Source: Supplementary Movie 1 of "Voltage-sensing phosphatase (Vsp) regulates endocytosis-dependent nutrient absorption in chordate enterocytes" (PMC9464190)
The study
Voltage-sensing phosphatase (Vsp) is a membrane protein that changes phosphoinositide lipids in response to membrane voltage. The authors ask where zebrafish Vsp (Dr-Vsp) is found and what it does in native tissues, especially the cells lining the larval gut.

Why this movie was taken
To examine the location of Dr-Vsp inside a cell, the authors used the cultured epithelial line MDCKII as a model of epithelial endocytosis. The cells were transiently co-transfected with Dr-Vsp fused to mCherry (shown in magenta) and Rab5 fused to EGFP (green), a marker of early endosomes. Where the two colours overlap, the pixels look white. It is a single-panel fluorescence time-lapse of 31 frames, with no treatment described. The frame interval and total duration are not stated and no clock is printed. Scale bar 20 µm.

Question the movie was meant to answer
Where in the cell is the Dr-Vsp signal, how does it relate to the Rab5 signal, and how do the two behave over time?

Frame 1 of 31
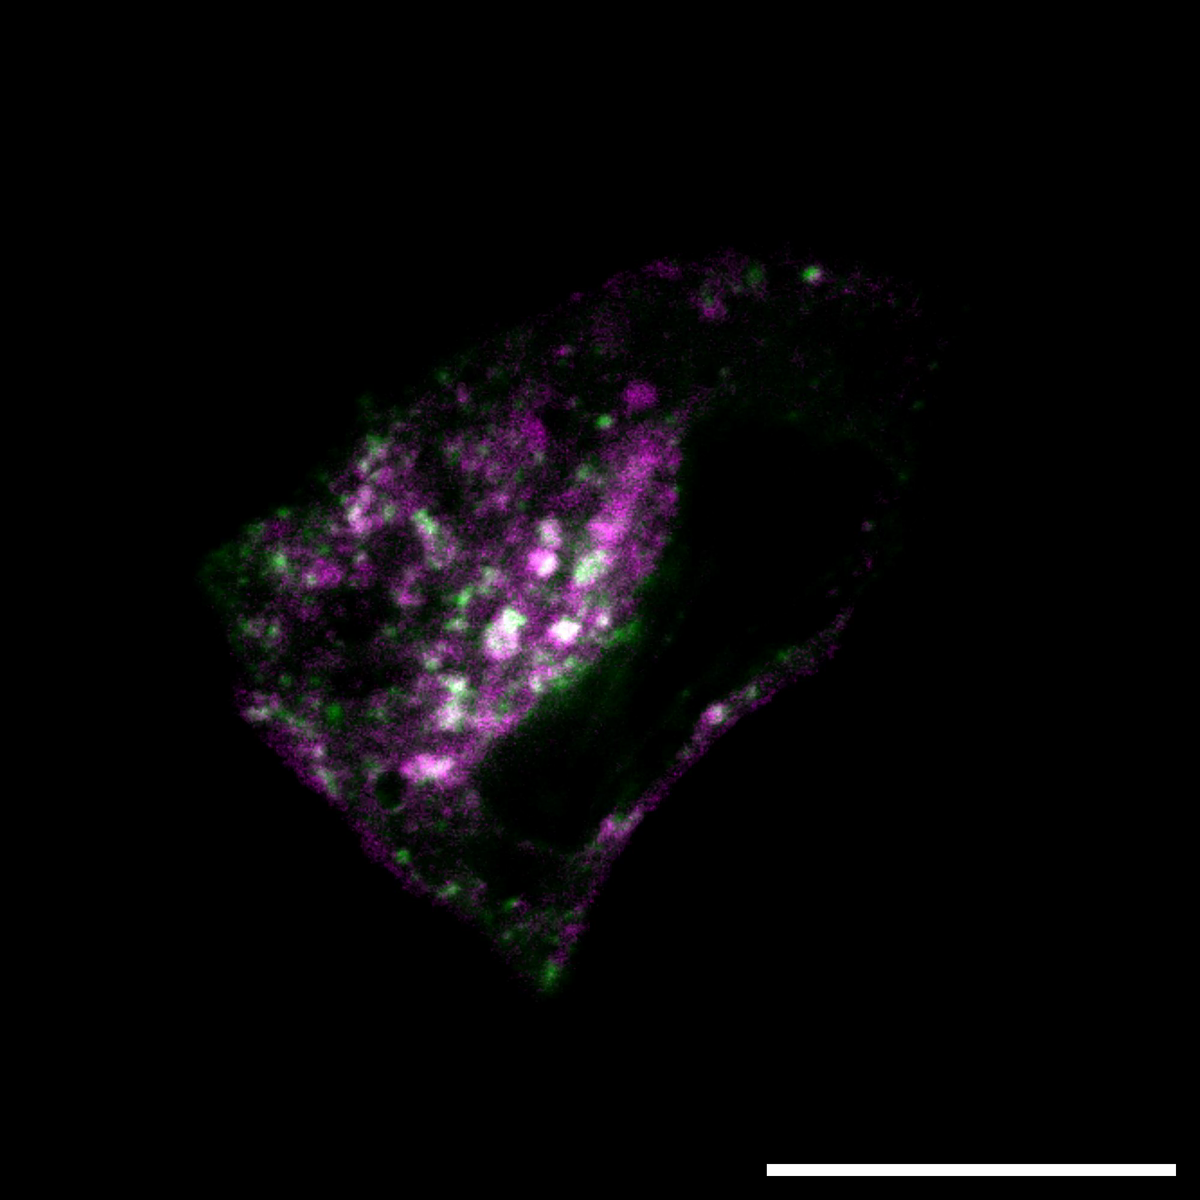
This transfected MDCKII cell carries Dr-Vsp-mCherry on internal membranes, and part of that pool sits on early endosomes marked by Rab5-EGFP. Endocytic vesicles shed from the plasma membrane normally fuse into early endosomes, where GTP-bound Rab5 recruits tethers and the lipid kinase Vps34, which makes PI3P; cargo is then recycled or sent toward lysosomes. Vsp couples a voltage sensor to a PTEN-like phosphatase that, in other work, removes phosphates from PI(4,5)P2 and PI(3,4,5)P3, so its location decides which membrane's lipids it could edit. The movie asks whether Dr-Vsp resides on these endosomes and travels with them.

Both markers coincide on the largest bodies, about 1–2 µm across, clustered beside a large signal-free region that is probably mostly nucleus. The overlap is partial: small Rab5 puncta, many near the cell edge, carry little Dr-Vsp, while a diffuse Dr-Vsp band along the nuclear side has little Rab5 above its surroundings and may be Golgi, ER or other endosomes. Most Dr-Vsp is intracellular, as mouse and human VSP are when expressed in cultured cells (PMC6456211), but one stretch of cell margin has a diffuse Dr-Vsp rim about three times stronger than its Rab5, possibly plasma membrane. Overexpressed Rab5 can itself enlarge endosomes, and one frame cannot tell endocytosed Dr-Vsp from newly made protein.

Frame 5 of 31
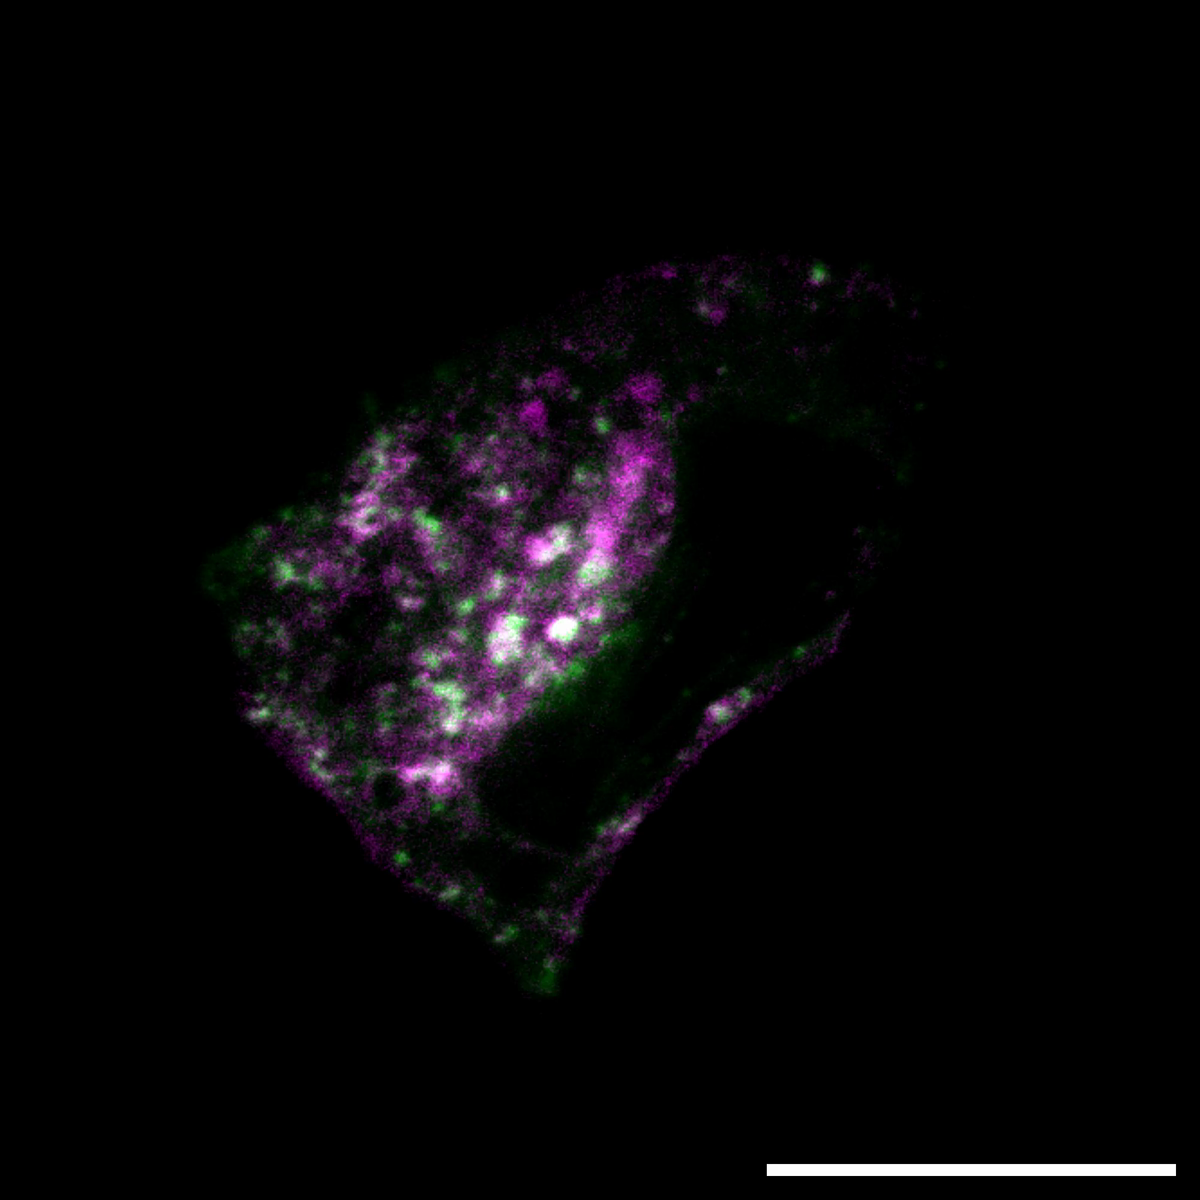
Dr-Vsp stays on the large Rab5 endosomes across these frames, so the overlap is unlikely to be chance crossing of separate vesicles. The two brightest double-positive bodies beside the nucleus remain almost in place with both markers, while many small puncta rearrange from frame to frame. Large endosomes are probably held by crowding or tethering, whereas smaller carriers move more freely, perhaps along microtubules.

Just above them, two neighbouring double-positive bodies draw together into one elongated, tilted body by the third frame and stay joined. Rab5 effectors drive such docking and homotypic fusion in other cells, but this body still has a Dr-Vsp-rich end and a Rab5-richer end, so close contact or rotation also fits. A Rab5-rich cap also persists on one large endosome, suggesting a membrane subdomain or an attached vesicle.

The nuclear-side band and a few rounded Dr-Vsp bodies gain no clear Rab5, which supports a separate, non-early-endosomal pool.

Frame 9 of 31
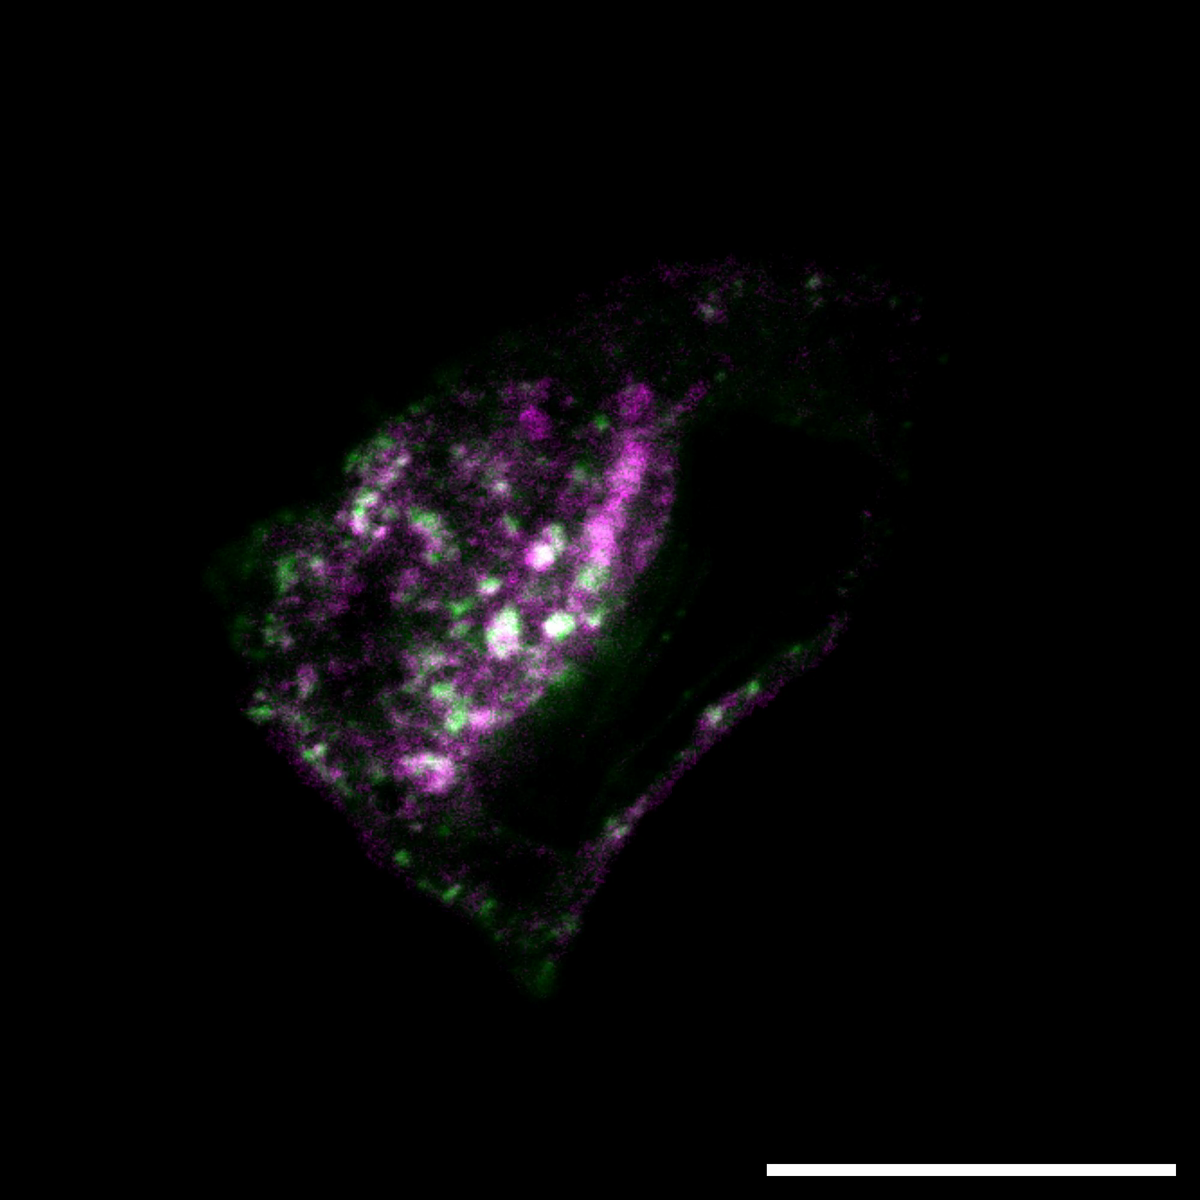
Dr-Vsp remains on the Rab5 endosomes, but its share of the two markers still differs between neighbouring bodies, so their membranes are not freely mixing. The elongated body that formed earlier now resolves into a compact, Dr-Vsp-rich lower part and a Rab5-richer upper part. This weakens the case for complete fusion in my last note; two docked endosomes, or one with stable subdomains, fit better. In contrast, the Rab5-rich cap on the large endosome nearby becomes less distinct, which could mean absorption, spreading or just rotation.

Near the cell margin, both markers outline a ring with a dim centre, clearest midway through the interval and more broken by its end. It is probably a swollen endosome carrying Dr-Vsp on its limiting membrane, though a circle of small vesicles would look similar. A curved Rab5-rich chain deeper in the cell separates into puncta, consistent with tubule fission or vesicles moving apart.

The nuclear-side band begins to acquire Rab5: its Rab5 signal above the flanking cytoplasm about doubles, while its Dr-Vsp rises only by about a third. A Rab5-rich body sits at the band's end nearest the large endosomes. The rounded Dr-Vsp bodies stay Rab5-poor, so bleed-through from Dr-Vsp is not the source; Rab5 recruitment, arriving early-endosomal membrane or a change of plane could be. Meanwhile the diffuse Dr-Vsp rim along the cell margin fades by about 30% while Rab5 there holds.

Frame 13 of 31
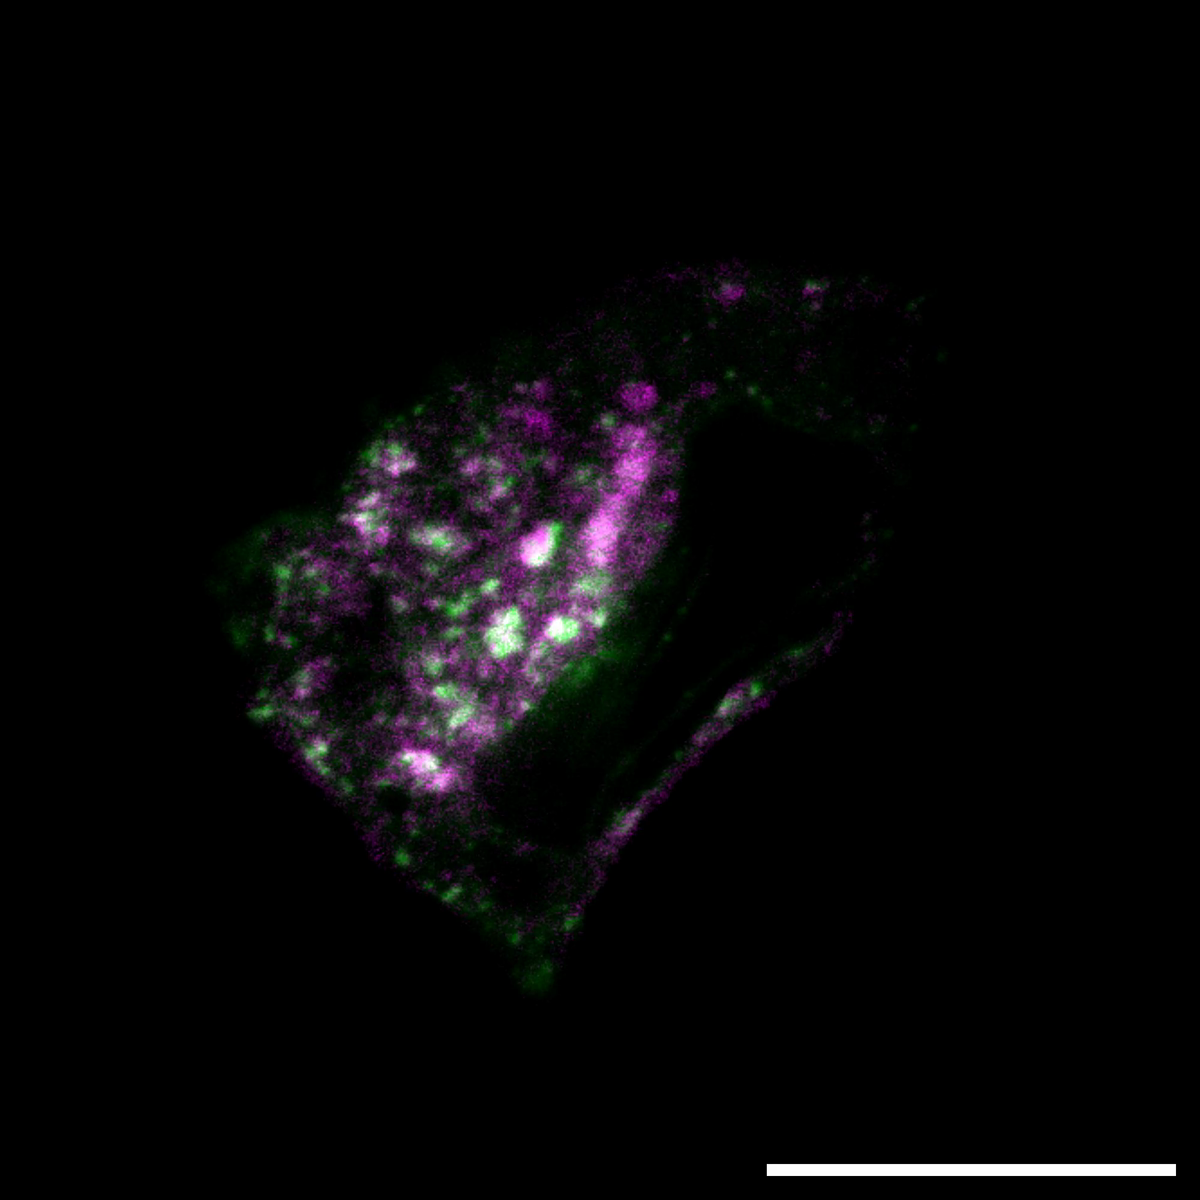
Dr-Vsp and Rab5 stay on the same large endosomes, but within each body they are shifting relative to one another. The tilted pair draws into a more compact body: its Rab5-richer upper part narrows to a crescent along one side of the Dr-Vsp-rich part. This makes gradual merging somewhat more plausible again, but the persistent crescent could equally be a retained Rab5 domain, or a docked endosome turning or leaving the focal plane. The two brightest bodies beside the nucleus hold position, and Rab5 now appears more prominent at their edges.

The ring near the cell margin is clear at first, then gives way to an irregular double-positive cluster, which weakens my reading of one swollen endosome and favours grouped small vesicles. Between the large endosomes, Rab5 puncta line up as a straight rod in one frame and are largely separate again in the next; this could be a short-lived tubule or just vesicles passing in line.

The nuclear-side band keeps the Rab5 it has gained, and a narrow Rab5-positive bridge links its end to the neighbouring Rab5-rich body. Continuity between the two compartments is possible, though close apposition would look the same. The rounded Dr-Vsp bodies still acquire no clear Rab5.

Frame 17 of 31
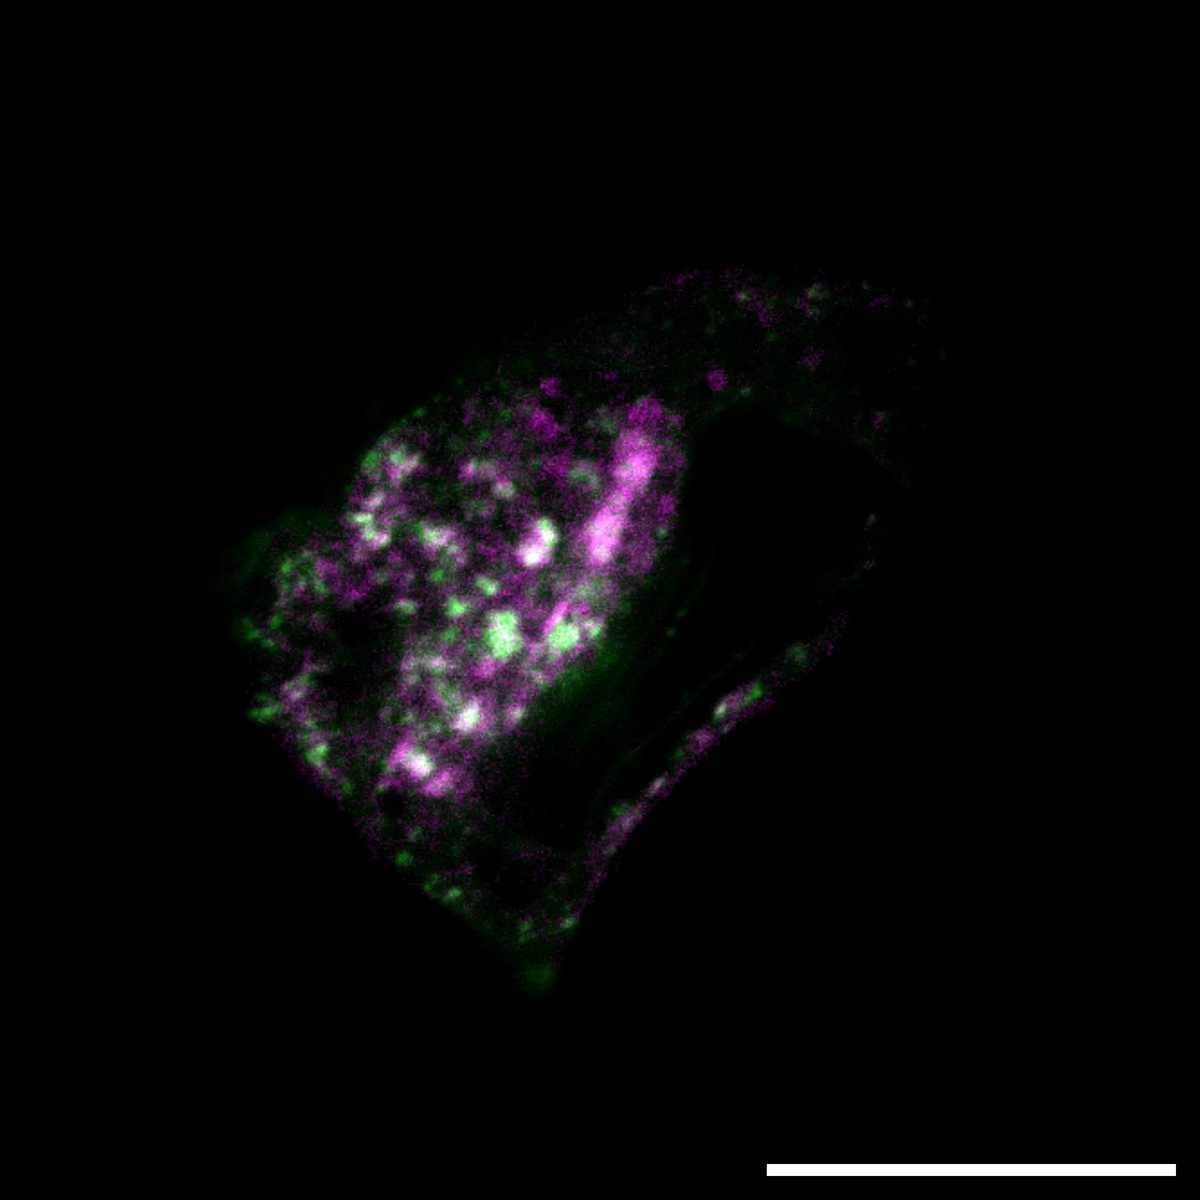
Dr-Vsp stays on the Rab5 endosomes, while the balance of the two markers keeps changing within single bodies. The tilted pair looks almost uniformly double-positive for two frames, then separates again into a Dr-Vsp-rich lower lobe and a Rab5-richer upper lobe. This weakens gradual merging, which I raised last time; two docked endosomes, or one with lasting subdomains, turning in and out of view, fit better.

Nearer the cell's lower end, loosely grouped Rab5 puncta condense over the last three frames into one compact, strongly double-positive body, consistent with clustering or fusion of early endosomes, though movement into focus could contribute.

Both large endosomes become relatively richer in Rab5, mainly because their Dr-Vsp signal falls, and a short Dr-Vsp-rich rod lies against the one closest to the nucleus in the final frame. It could be a sorting tubule carrying Dr-Vsp away, or a passing carrier.

The nuclear-side band gains still more Rab5 and now stands out in both markers, while the Rab5-rich body at its end pulls apart from it and dims. That body's membrane may be joining the band, or it may be leaving the focal plane. A rounded, Rab5-poor Dr-Vsp body moves up against the band's other end, so a compartment without Rab5 now touches one that carries it.

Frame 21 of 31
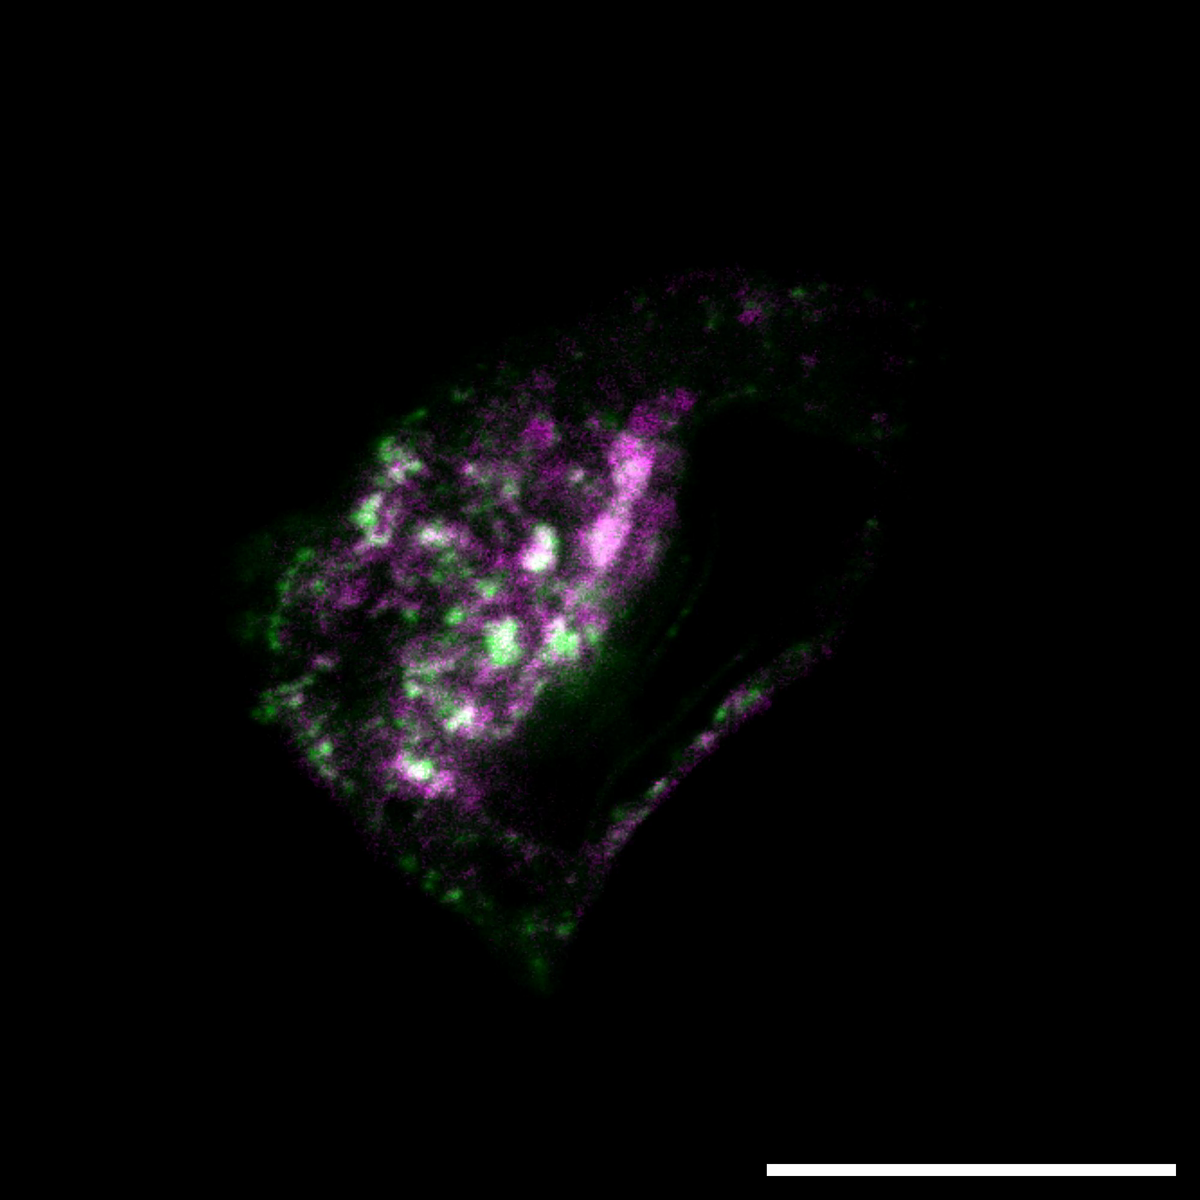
Dr-Vsp now seems to be joining the large Rab5 endosome nearest the nucleus, not leaving it. The Dr-Vsp-rich rod beside it shortens within one frame, and a double-positive patch then persists on that side through the last frame. This weakens my suggestion of a departing sorting tubule; a docking or fusing carrier, or a tubule retracting into the endosome, fits better, though tilting of the rod out of focus is possible.

The compact double-positive body toward the cell's lower end loosens into an irregular cluster, so its earlier condensation was probably reversible grouping, not completed fusion. At the cell margin, puncta rearrange into a hooked, partly closed loop carrying both markers, again compatible with a curved endosome or a vesicle cluster. Along the margin facing away from the nucleus, the diffuse Dr-Vsp rim keeps fading, and Rab5 is now the stronger marker there.

The nuclear-side band carries more Rab5 again, and its former Rab5-rich neighbour has thinned to a haze. A small rounded Dr-Vsp body moves in toward the larger one at the band's other end and touches it by the last frame. Neither rounded body gains clear Rab5; exchange between them is possible, but fusion is unproven.

